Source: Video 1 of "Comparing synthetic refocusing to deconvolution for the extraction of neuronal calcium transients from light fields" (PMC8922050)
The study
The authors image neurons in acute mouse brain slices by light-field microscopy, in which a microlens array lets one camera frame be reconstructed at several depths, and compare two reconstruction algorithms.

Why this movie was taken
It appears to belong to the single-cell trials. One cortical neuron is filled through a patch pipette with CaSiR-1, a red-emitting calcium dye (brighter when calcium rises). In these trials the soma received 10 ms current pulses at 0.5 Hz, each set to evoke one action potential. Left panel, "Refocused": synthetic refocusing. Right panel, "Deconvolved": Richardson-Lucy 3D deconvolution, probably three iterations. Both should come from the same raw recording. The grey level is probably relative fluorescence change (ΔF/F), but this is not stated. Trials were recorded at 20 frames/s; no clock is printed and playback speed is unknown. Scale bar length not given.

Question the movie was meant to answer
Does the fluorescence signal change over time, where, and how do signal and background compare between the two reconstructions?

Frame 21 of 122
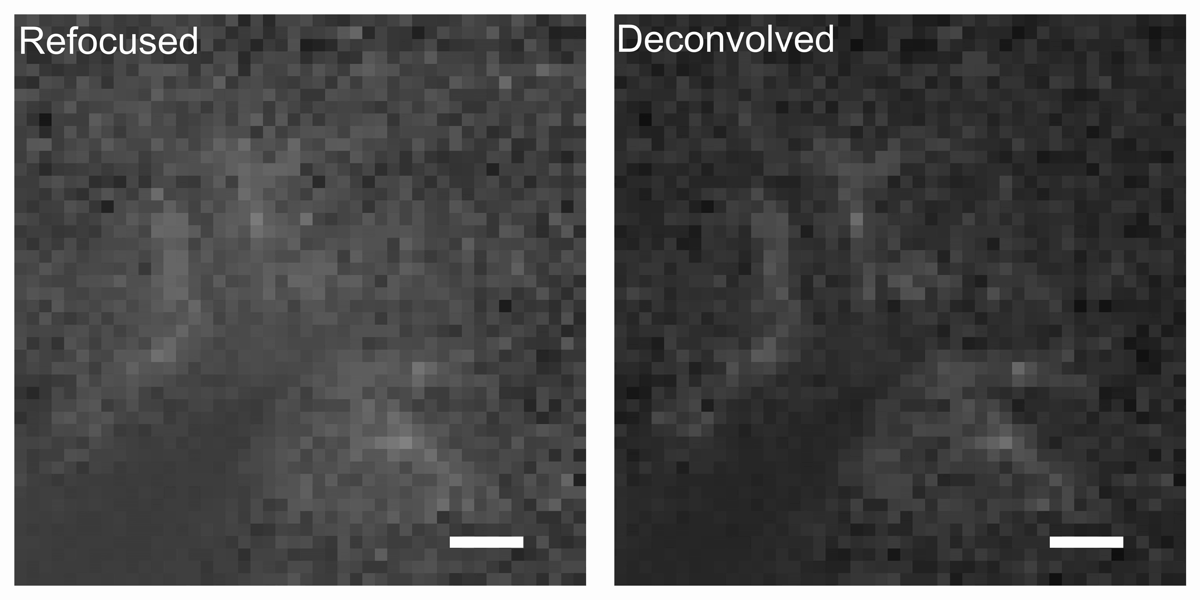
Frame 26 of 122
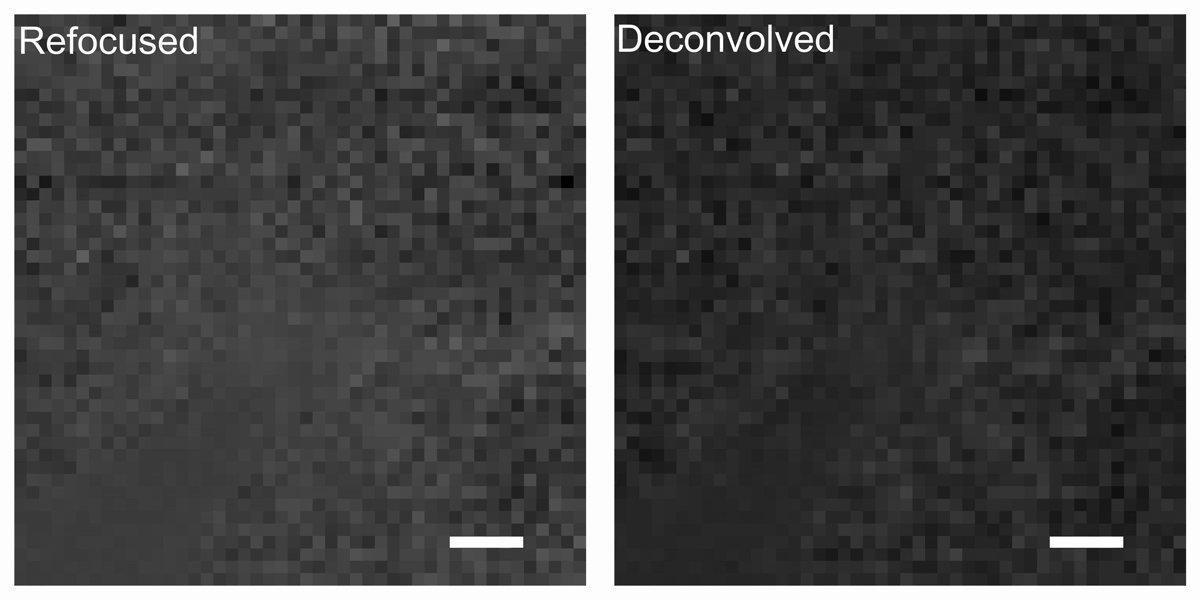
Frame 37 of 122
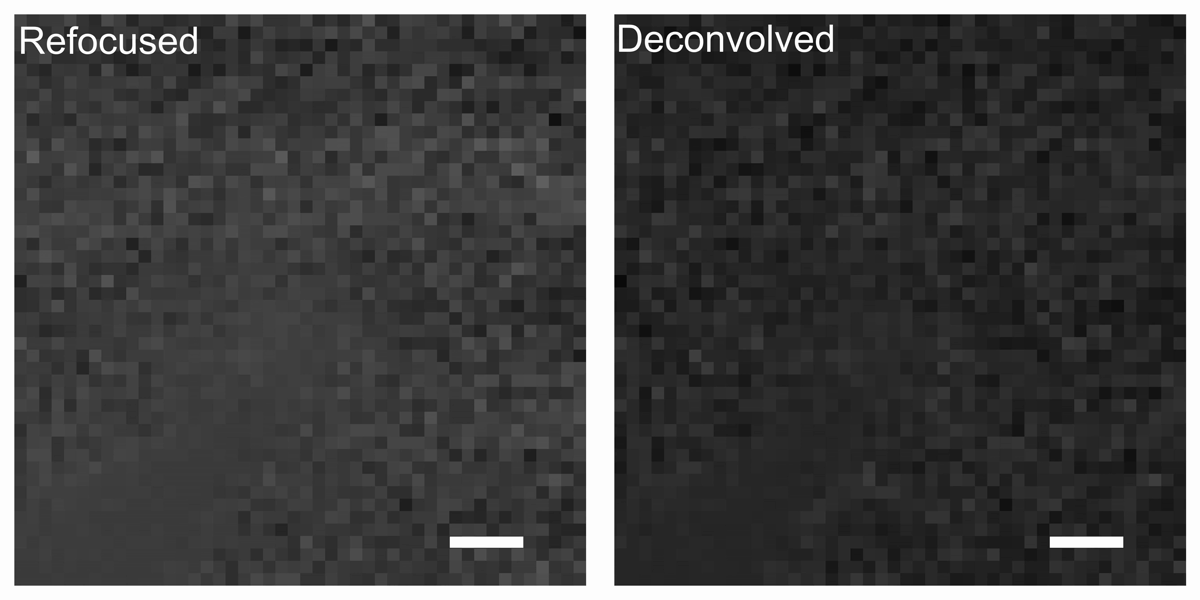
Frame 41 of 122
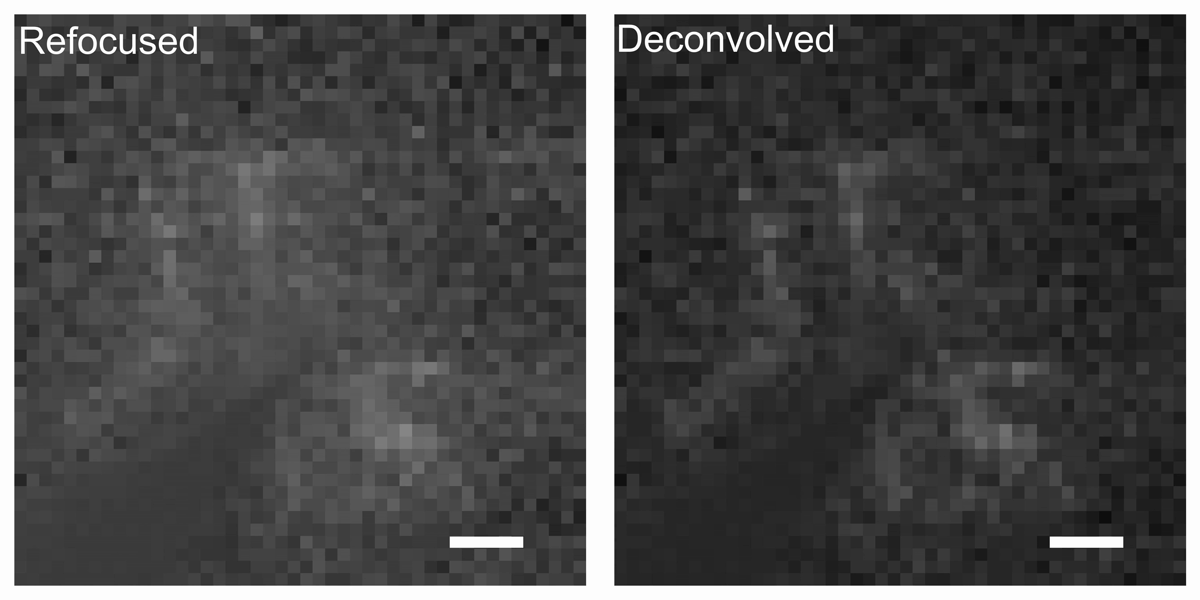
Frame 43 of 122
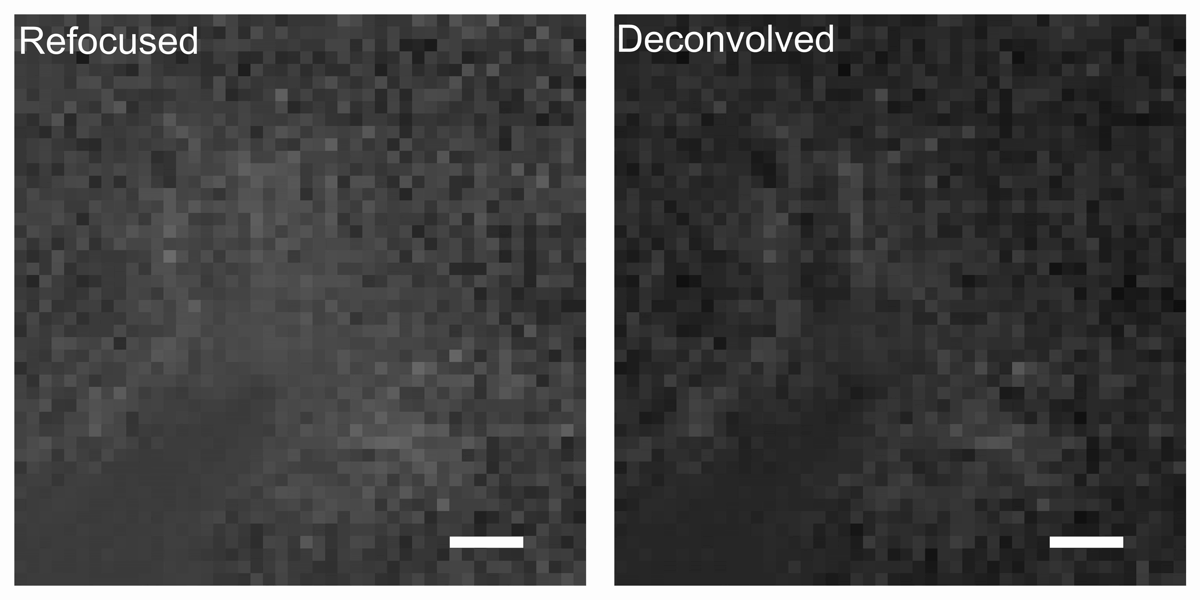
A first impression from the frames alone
A weak, late and slow calcium signal in the soma, with a different time course from the dendrites. Seen: after each dendritic response a smooth lightness remains over the soma. It is about a quarter of the dendritic change, peaks about a frame later, decays over roughly 9-12 frames against about 2.5 in the dendrites, and starts responses 2-5 still about a fifth to a quarter of its peak above rest. It does not build up further, as expected if a slow linear decay is sampled every 20 frames. Established: a low surface-to-volume ratio slows somatic clearance, and calcium in the nucleus rises late and falls slowly. Inference: the signal may be largely nuclear or deep cytosolic calcium, diluted by steady pipette light. If so, the small amplitude says little about how much calcium enters at the somatic membrane.

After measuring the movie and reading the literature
Cell body calcium signal slower than in dendrites
In one nerve cell stimulated five times, the cell body brightens weakly, peaks about one frame (0.05 s) later and fades more than twice as slowly as its thin branches; the paper already gives cell-body and branch durations that show this, and a slower cell body is expected.

The limits come first. This is one cell and one recording; frames of dF/F cannot be registered; and no test here separates nucleus, deep cytosol, cell geometry and dye concentration. The cause is therefore inference.

What is seen is simple. When the neuron is stimulated, its thin dendrites light up at once and fade within a few frames. The soma, held by the dye pipette, responds weakly and slowly. I placed the soma independently from the static z-stack in the other movie and measured five responses, each against its own baseline. The soma outlasts the dendrites in 5 of 5 responses in both reconstructions, on average 5.7 frames against 2.4 at half height. It peaks after the first frame in 5 of 5 refocused and 4 of 5 deconvolved responses. Its amplitude is 10-16% of the dendrites', not a quarter. Among equally dim places away from the soma, 1 of 233 refocused and 0 of 141 deconvolved boxes lag as much, and none has so long a tail.

Two of the reader's details fail. The decay is about 5-7.5 frames, not 9-12. The raised level before responses 2-5 climbs from 5.9 to 10.5 and is still 8.0 at the end. It has the bipolar pattern of a small shift at the pipette edge, so it is mostly drift, though a slow dye or calcium part is not excluded.

Some measurements cut against a neat slow component. The averaged fit needs one clearly, but in single responses it wins in only 3 of 5 refocused and 4 of 5 deconvolved, and its size falls across the five responses. Drift probably explains this, but amplitude and decay constant remain uncertain.

The likeliest explanation is ordinary: a larger, dye-rich compartment clears calcium more slowly and fills inward late. The centre pixels do rise latest, but with a soma two to three pixels wide and fast dendritic light at its rim, this does not show a nuclear source. The reader's caution that a small dF/F says little about membrane calcium entry is reasonable, given the very bright resting soma.

The source paper already gives somatic widths of 0.22-0.24 s against 0.13-0.14 s in dendrites, and notes that dendrites appear brighter than the soma. A review gives the volume argument, and a fura-2 study the order dendrite, sub-membrane, centre, nucleus. Only the lag in this one cell is left, and it is expected.

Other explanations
1. Mainly nuclear calcium (about 10-15% as dominant cause). For: the slowest pixels (row 27, cols 19-20) are at the soma centre, refocused 8.9, 14.7, 14.3, 12.8 and deconvolved 1.3, 6.1, 7.8, 7.7; the upper rim is 32.1, 31.9, 21.8. Against: the soma is 2-3 pixels wide and the rim mixes in bright fast dendrite, which gives the same gradient. Untested.
2. Blurred dendritic light as the slow part (under 3%): its course does not match. It may supply the fast part at the rim. The deconvolved centre has a negative fast coefficient (-7.0), so deconvolution may remove fast light there and the exact lag depends on reconstruction.
3. Motion, focus or pipette drift. Likely (about 85%) for most of the standing offset: bipolar map, darkening pipette edge 0.1, -0.3, -1.5, -5.3, -5.7, -6.6, persistence to the end. Against a pure pipette drift: the first step (5.9) comes before the edge darkens much, so a slow calcium or dye component is not excluded. Under 5% for the response-locked transient, which survives drift removal.
4. Steady pipette light: may lower dF/F; constant light cannot change the time course.
5. Display scaling for 'clearest in the refocused view' (likely, inference): dendrites are about 14% refocused and 24% deconvolved in Fig. 2a2 (my reading), yet equally bright in the movie. If that trace is this recording, soma dF/F is about 2.2% and 2.5%.

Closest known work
Nearest: PMC8922050 (source, opened): same dye and experiment, probably the same cell; longer somatic than dendritic widths (n = 3 cells) and weaker somatic dF/F. Left over: only the roughly one-frame lag in 1 cell and a direct comparison.
PMC6664352 (review, opened at passages): proximal apical dendrite decay about 70 ms; the cell body should be slower because of larger cytosolic volume, by an estimated factor of about 150%; indicator buffering prolongs transients. Same phenomenon and cause; the ratio here (about 2 to 3) is larger.
PMC9795003 (opened at passages): cultured hippocampal neurons, fura-2; rise first in dendrites, then sub-membrane, central and last nuclear regions. Same order, covering the lag in kind; differs in stimulus (trains, high potassium), AM loading and a larger somatic than dendritic amplitude.
PMC1950097 (opened at passages): no measurable nuclear-envelope delay up to 11.6 Hz; weakens a special nuclear reading, on much slower timescales.
PMC2262942 (opened at passages): not a close match.

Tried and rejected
First averaging used wrong onsets (17, 38, 58, 79, 100, from the contact sheets) and smeared the responses; values discarded, only soma localisation and static-stack data kept. Fits tied to the initial rest rejected because of the standing offset. Deconvolved ratio maps blow up where frame 0 is near zero (12.9, -13.5), so not used as nuclear proof. Single-response fits are limited by drift and noise and are reported although they weaken the averaged fit. Registration not possible. Searches for nuclear delay after single action potentials and for dye buffering gave nothing closer.

